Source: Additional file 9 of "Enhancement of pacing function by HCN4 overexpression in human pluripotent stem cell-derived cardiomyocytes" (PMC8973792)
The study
The authors insert human HCN4, which encodes a channel producing a pacemaker current, together with EGFP into the AAVS1 locus of human induced pluripotent stem cells (iPSCs). They differentiate these into cardiomyocytes and test their spontaneous beating and their pacing ability in vitro.

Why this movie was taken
It belongs to the co-culture test of pacing. EGFP-positive HCN4-overexpressing cardiomyocytes were seeded on a coated spot in the centre of a well; four days later EGFP-negative cardiomyocytes from the unmodified parent iPSC line were added. Beating was counted under an optical microscope on day 7 of this protocol, three days after the parent cells were added; that this movie is from that day is likely but not stated. Single transmitted-light view, no fluorescence visible: the left half is HCN4-overexpressing cardiomyocytes, the right half parent-line cardiomyocytes. A companion movie uses EGFP-positive cells without HCN4 overexpression. No clock or scale bar is visible; frame interval and playback speed are not stated.

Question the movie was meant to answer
Do the cells in each half contract, how often, and how does the timing compare between the two halves?

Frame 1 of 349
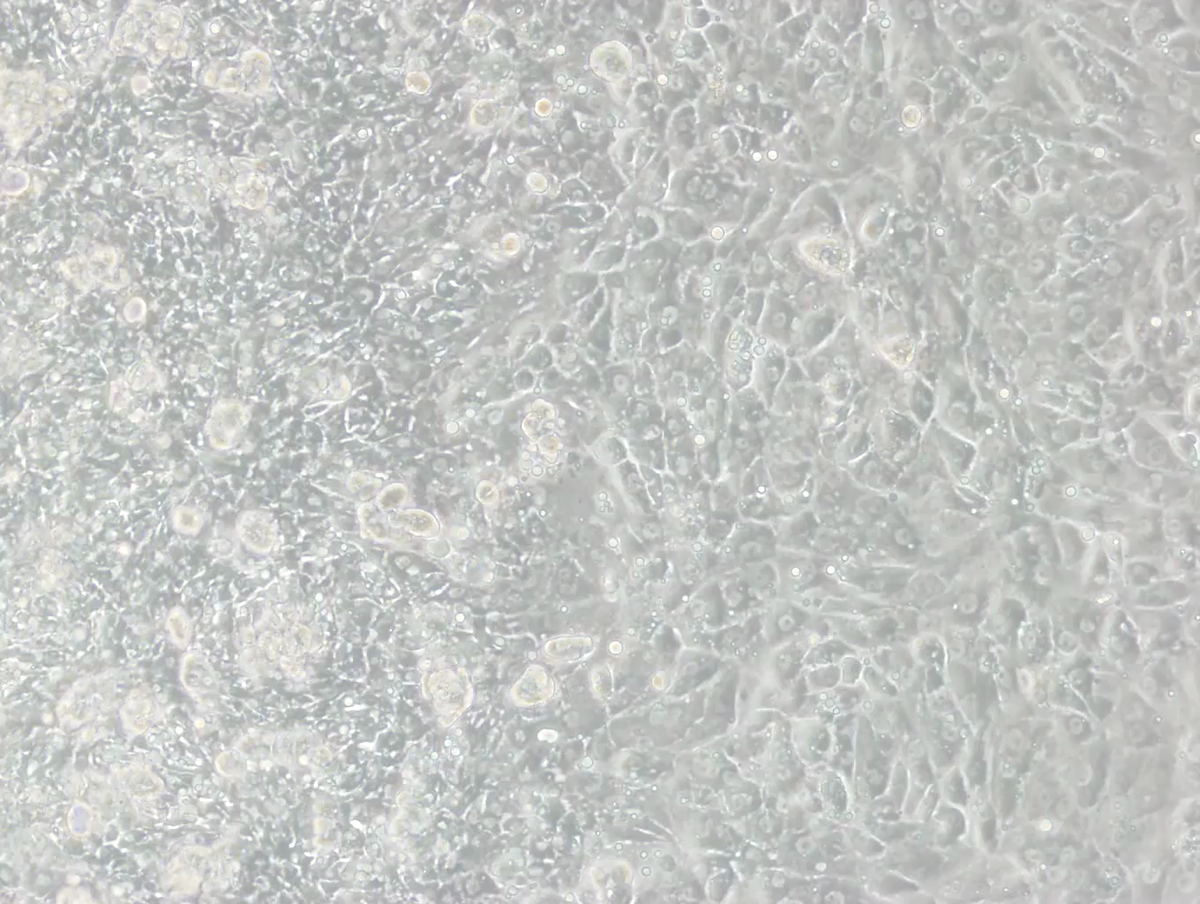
Two populations of human iPSC-derived cardiomyocytes share this culture: HCN4-overexpressing cells seeded first on the central spot, and parent-line cells added around them four days later. HCN4 channels open when the membrane becomes negative after each beat and carry an inward, mainly sodium current (the funny current), which helps push the cell back toward threshold. The action potential then admits calcium, more calcium leaves the sarcoplasmic reticulum, and the myofibrils shorten. In heart tissue, gap junctions pass that depolarisation from cell to cell, so a faster group can drive slower neighbours. The parent cells probably have some rhythm of their own, as iPSC-cardiomyocytes often do, so the test is whether both halves contract and whether their timing is linked.

Here the HCN4 cells form a crowded, highly refractile, probably multilayered sheet, with rounded cells and clumps on top that may be dead or loosely attached. The parent cells lie flatter and more spread, with many outlines and nuclei visible. The two sheets meet without a continuous cell-free gap, so electrical coupling is physically possible, though gap junctions cannot be seen. One frame cannot show whether either half is contracting or resting; displacement in later frames will report contraction, not voltage or HCN4 current.

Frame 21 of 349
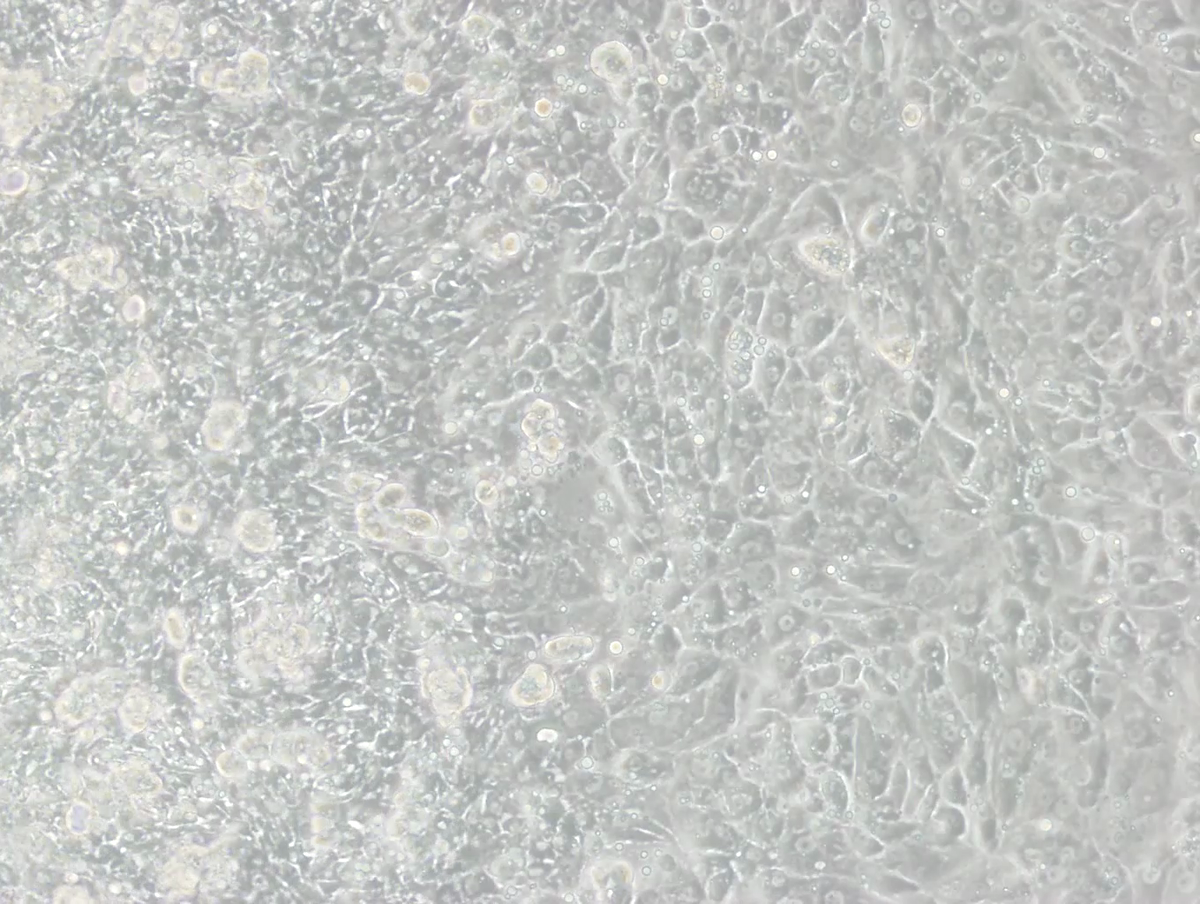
Both populations contract in this interval. Between the first two frames the HCN4-overexpressing sheet draws toward the border while parent cells just across it shift the opposite way, so the tissue shortens toward the border. Farther out, parent cells also move, but less and in differing directions, each patch toward its own local centre. Movement that neither fades with distance nor shares one direction fits parent cells shortening by their own calcium-triggered myofibrils better than passive tugging by the HCN4 sheet.

The shortened state holds through frame 20. At frame 21 the HCN4 sheet swings past its resting place, away from the border, while the parent cells are already more than half relaxed. This late swing is therefore the end of a beat, not its start. Probably the near-border cells let go first while denser HCN4 tissue deeper in the spot still pulls, but that is a guess.

The picture refreshes only every six or seven frames, so this beat cannot show which side fired first. Shared timing fits electrical coupling across the border; HCN4 current itself is not visible.

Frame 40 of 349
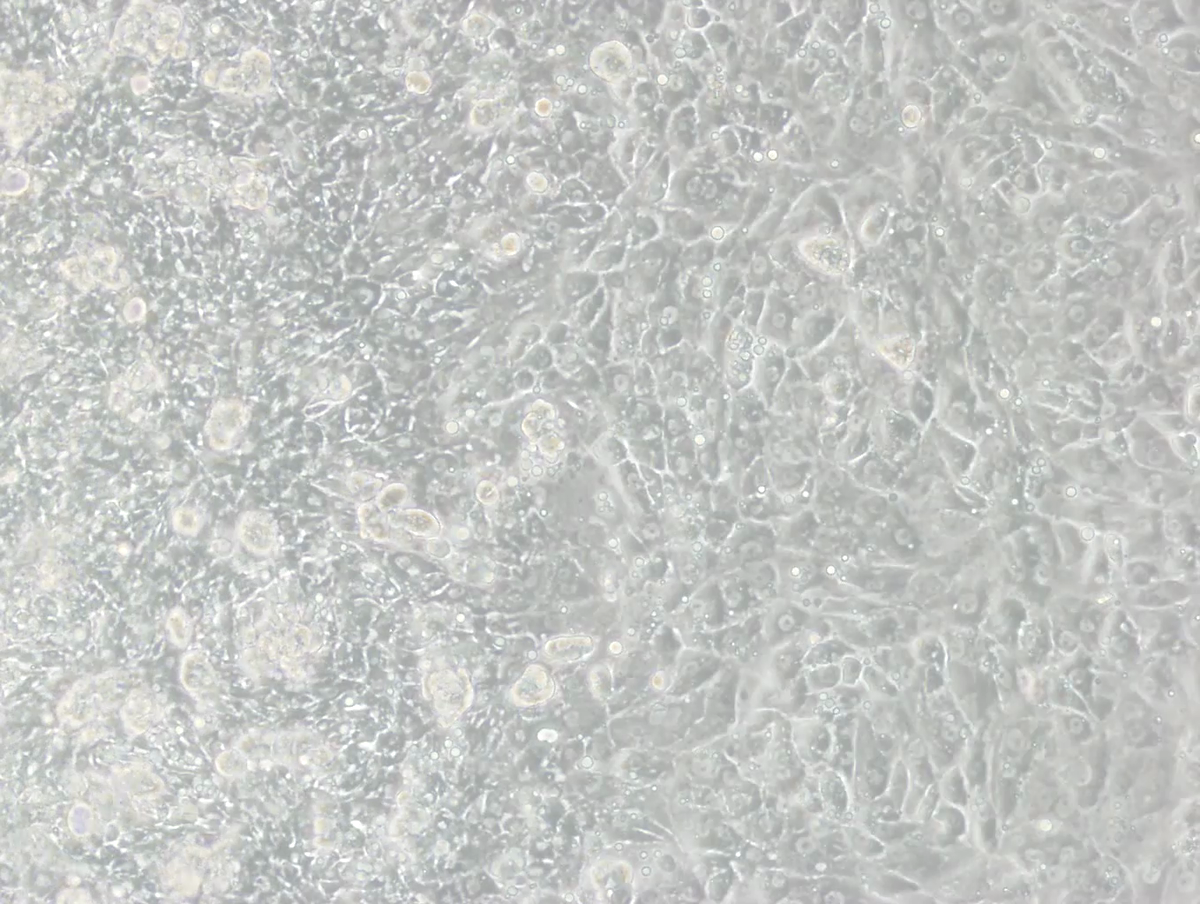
Both populations relax and rest. By frame 27 the HCN4-overexpressing sheet has moved back toward the parent cells from its late swing, and the parent cells have lost nearly all of their shortening; by frame 34 both halves lie where they did in the first frame. This full return makes the earlier movement a contraction with elastic recoil rather than drift or crawling. In cardiomyocytes, relaxation follows when SERCA returns calcium to the sarcoplasmic reticulum and the sodium-calcium exchanger expels the rest, so cross-bridges detach and stretched neighbours and matrix restore the layout.

During the pause, funny current through HCN4 probably helps carry the membrane of the HCN4 cells back toward threshold, though stillness cannot show it. At frame 40 cells at the border draw together very slightly, while the deeper HCN4 cells and the far parent cells stay at rest. This may be the first sign of another beat, but it only just exceeds the resting scatter.

The parent cells rest when the HCN4 cells rest, which is what a linked rhythm would give. One beat cannot separate that from chance.

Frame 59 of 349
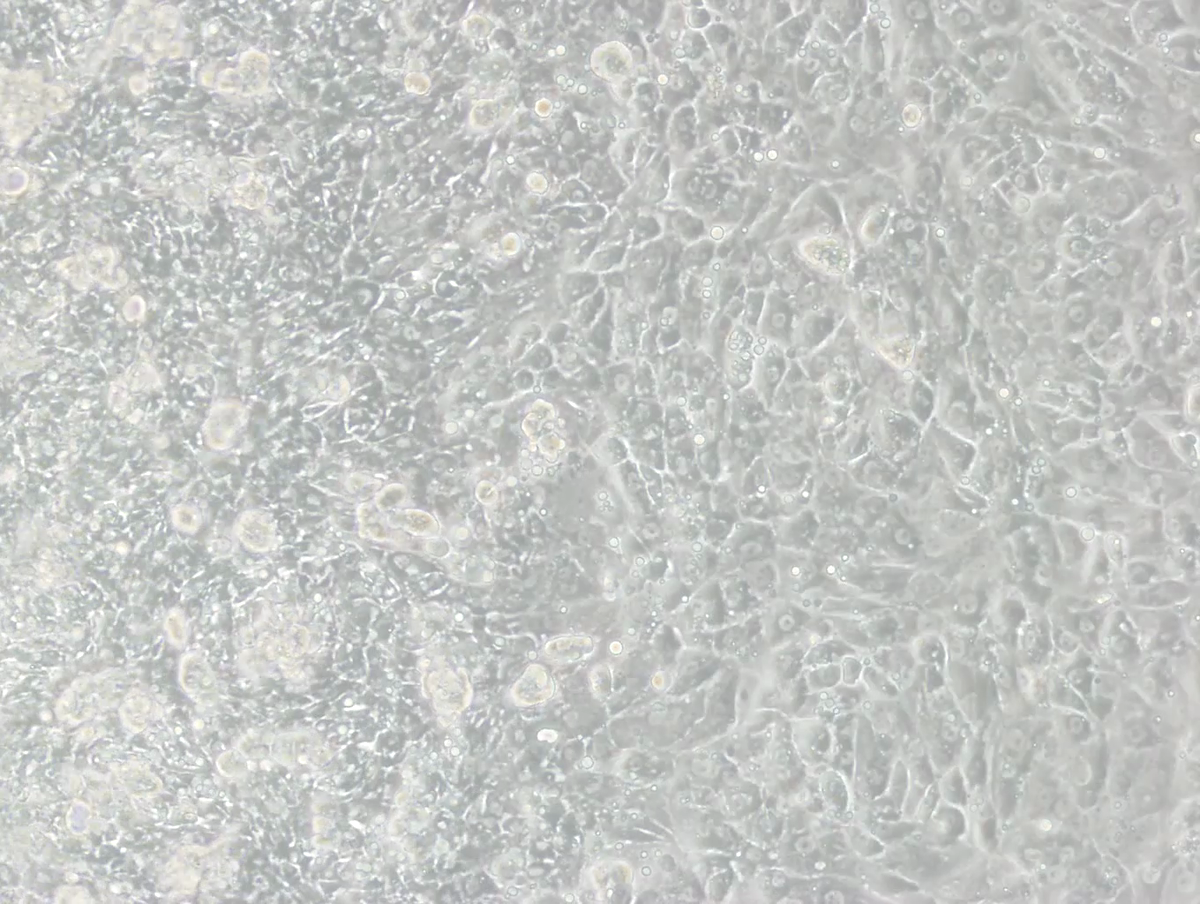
Both populations beat a second time. At frame 46 the HCN4-overexpressing sheet is drawn toward the border and the parent cells are shortened as well, in the same local pattern as in the first beat. At frame 53 HCN4 cells near the border have begun to ease while the parent cells are still close to full shortening. At frame 59 the HCN4 sheet swings away from the border, past its resting place, and the parent cells have lost about two thirds of their shortening.

The repeated pattern means that the same cells pull along the same axes each time, as expected when an action potential releases calcium throughout a fixed network of myofibrils. The two late swings, at frames 21 and 59, are 38 frames apart, a first estimate of the beat interval.

The parent cells have now contracted once for each HCN4 beat, with no extra beat of their own. That fits one rhythm shared through gap junctions, but it does not show which side sets it. Funny current through HCN4 would favour the HCN4 cells reaching threshold first.

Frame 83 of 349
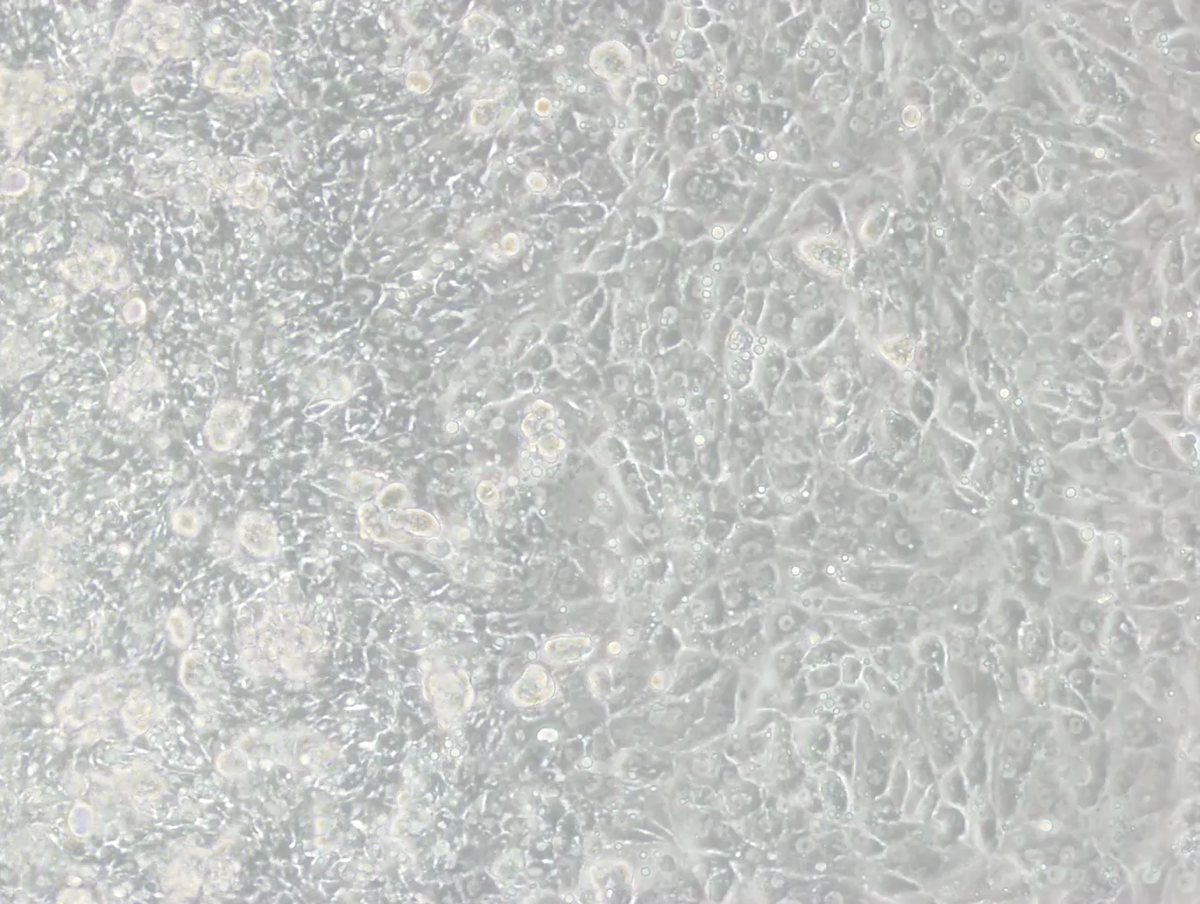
Both populations finish relaxing, rest, and begin a third beat. The HCN4-overexpressing sheet is back from its late swing by frame 65 and the parent cells have almost recovered too; at frame 72 both are at rest. As calcium falls and cross-bridges detach, stretched cell contacts and matrix pull each half back to the same layout.

From frame 78 cells at the border draw together to nearly half of their usual excursion. The HCN4 sheet behind them has started more weakly, and the far parent cells have not moved at all. This picture catches a beat just as it begins. The HCN4 side and border start while the far parent cells are still relaxed, as expected if excitation spreads into the parent sheet from the HCN4 side. A slower mechanical rise in the flat parent cells could look the same, and cells on the parent side of the border may at first be tugged passively.

The rest between beats has lasted no more than about 13 frames. Funny current through HCN4 is probably one of the currents that end it.

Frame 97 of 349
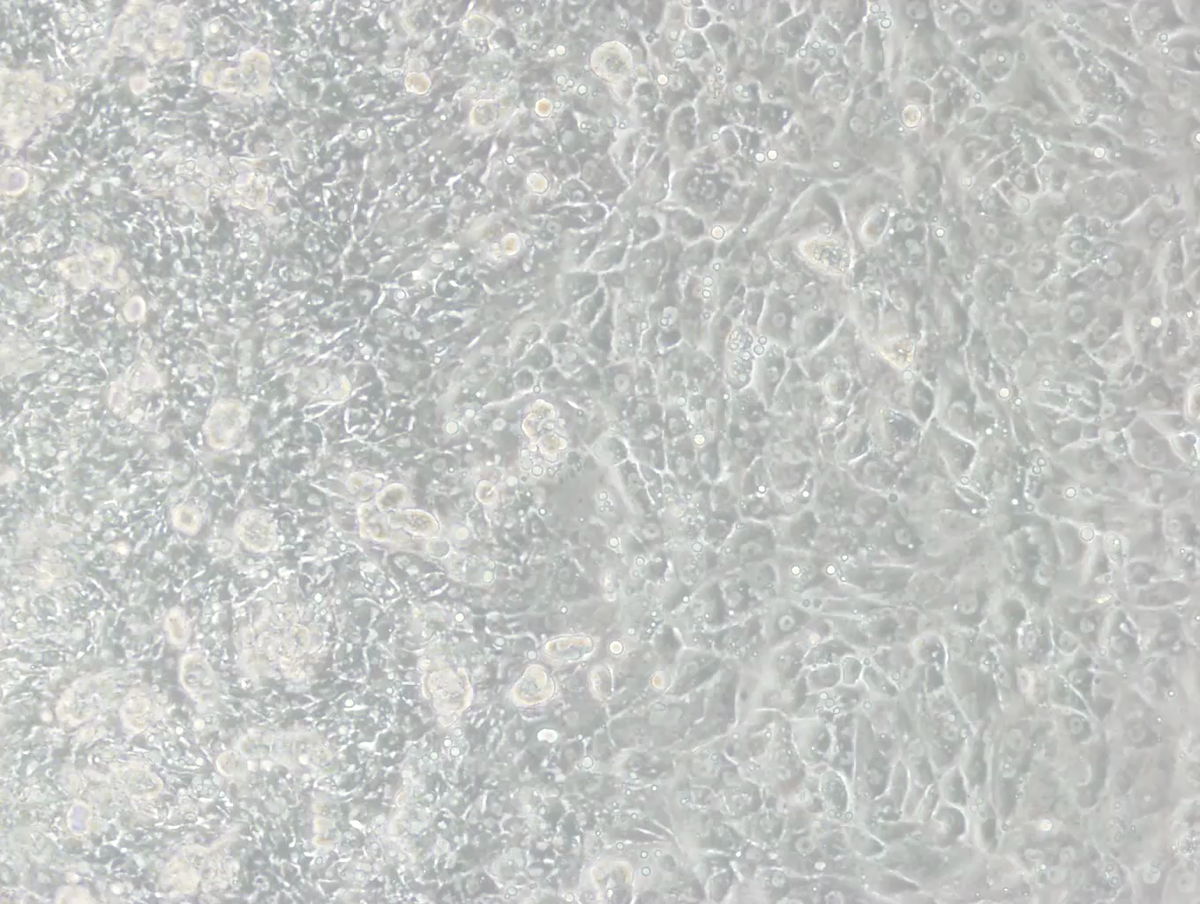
Both populations complete the shortening of the third beat. At frame 85 the HCN4-overexpressing sheet is fully drawn toward the border and the parent cells, near and far, are shortened with it. By frame 91 HCN4 cells near the border have given up about half of their movement, while the parent cells are still close to full shortening. At frame 97 the HCN4 sheet sits slightly beyond its resting place, away from the border, and the parent cells have nearly relaxed.

This late swing is smaller than at frame 59. The likely reason is that the picture was taken a little later in the swing, since it refreshes only every six or seven frames, so it is not evidence of a weaker contraction.

The swing comes 38 frames after the one at frame 59, which itself came 38 frames after the first. The interval is therefore steady over three beats, as expected of a pacemaker rhythm, to which HCN4 current plausibly contributes. The parent cells have followed one to one. Their shared rhythm fits coupling, though the movie does not report the electrical signal.

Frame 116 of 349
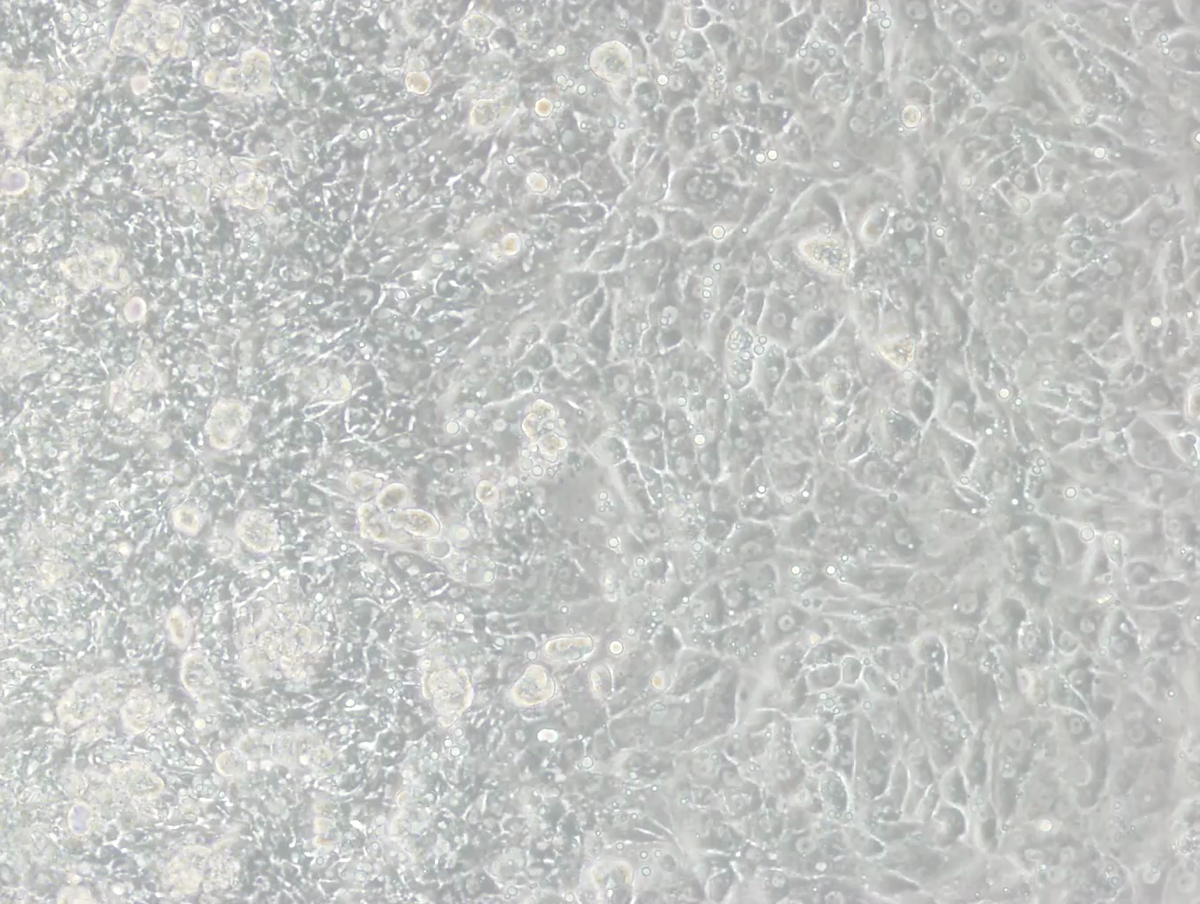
Both populations recoil and rest. The HCN4-overexpressing sheet comes back toward the parent cells by frame 104, and by frames 110 to 116 neither half shows any displacement. Stillness on both sides marks diastole: calcium has been cleared, cross-bridges are detached, and neighbours and matrix have pulled the cells back to the layout they held before the beat.

Funny current through HCN4 is probably depolarising the HCN4 cells during this pause, together with the native currents of iPSC-cardiomyocytes, but a resting sheet cannot show it.

The parent cells also show no movement of their own here. If they had an independent and faster rhythm, a beat might have appeared in this gap or in the earlier ones; none has. They therefore either have a slower rhythm or are reset by each shared beat. Both possibilities suit pacing by the HCN4 side, and neither proves it.

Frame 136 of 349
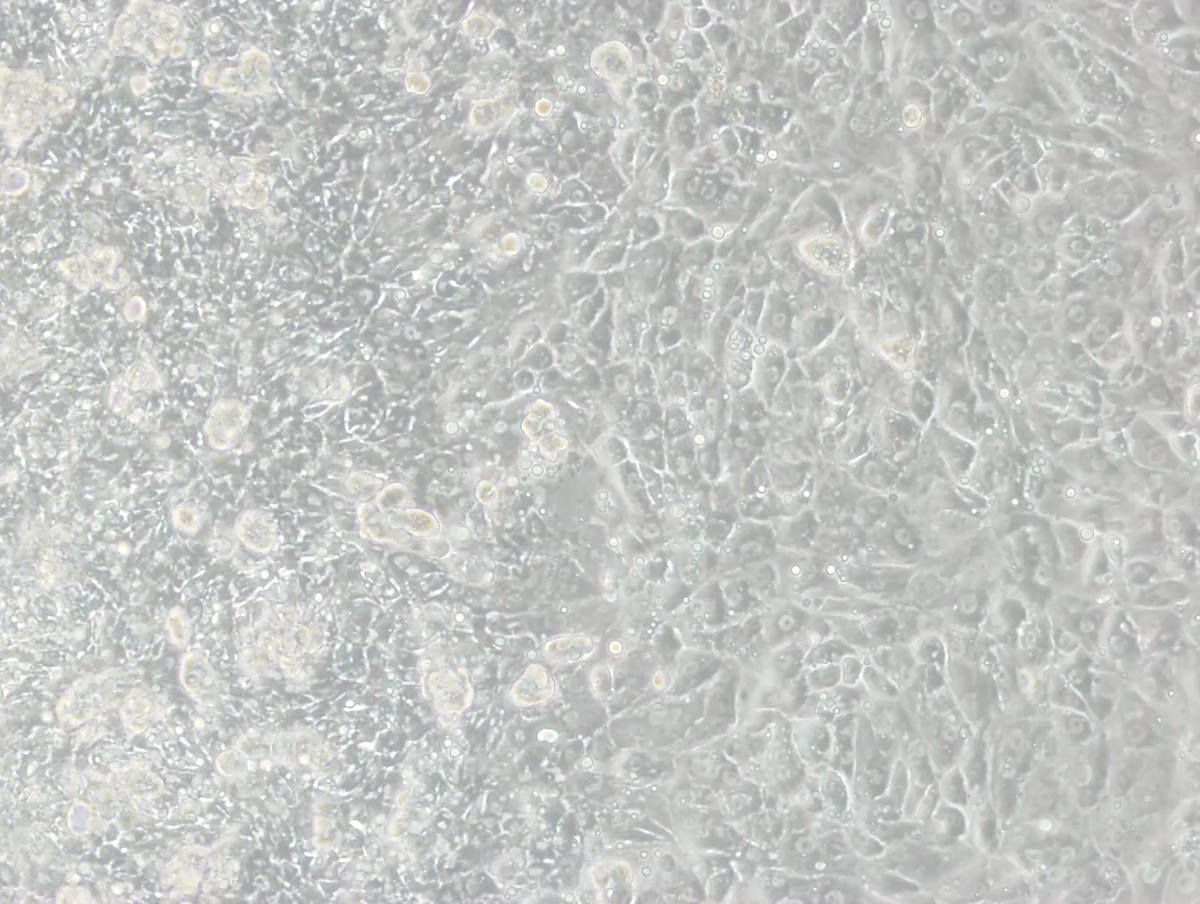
Both populations beat a fourth time, and several stages are caught. At frame 117 the HCN4-overexpressing sheet has made about half of its movement toward the border and cells at the border about three quarters, while the far parent cells have made only about a sixth. At frame 123 both halves are fully shortened. At frame 129 HCN4 cells near the border are already back at their resting place, but the parent cells are still mostly shortened. At frame 136 the HCN4 sheet shows a small late swing away from the border and the parent cells are nearly relaxed.

The parent cells thus start later and relax later than the near-border HCN4 cells. That order fits excitation reaching the far parent cells after the HCN4 side, although slower shortening and relaxation in the flat parent layer would also produce it.

The rhythm stays at about 38 frames, and every HCN4 beat so far has a parent beat. HCN4 current plausibly sets the pace, although unmodified iPSC-cardiomyocytes can also beat spontaneously.

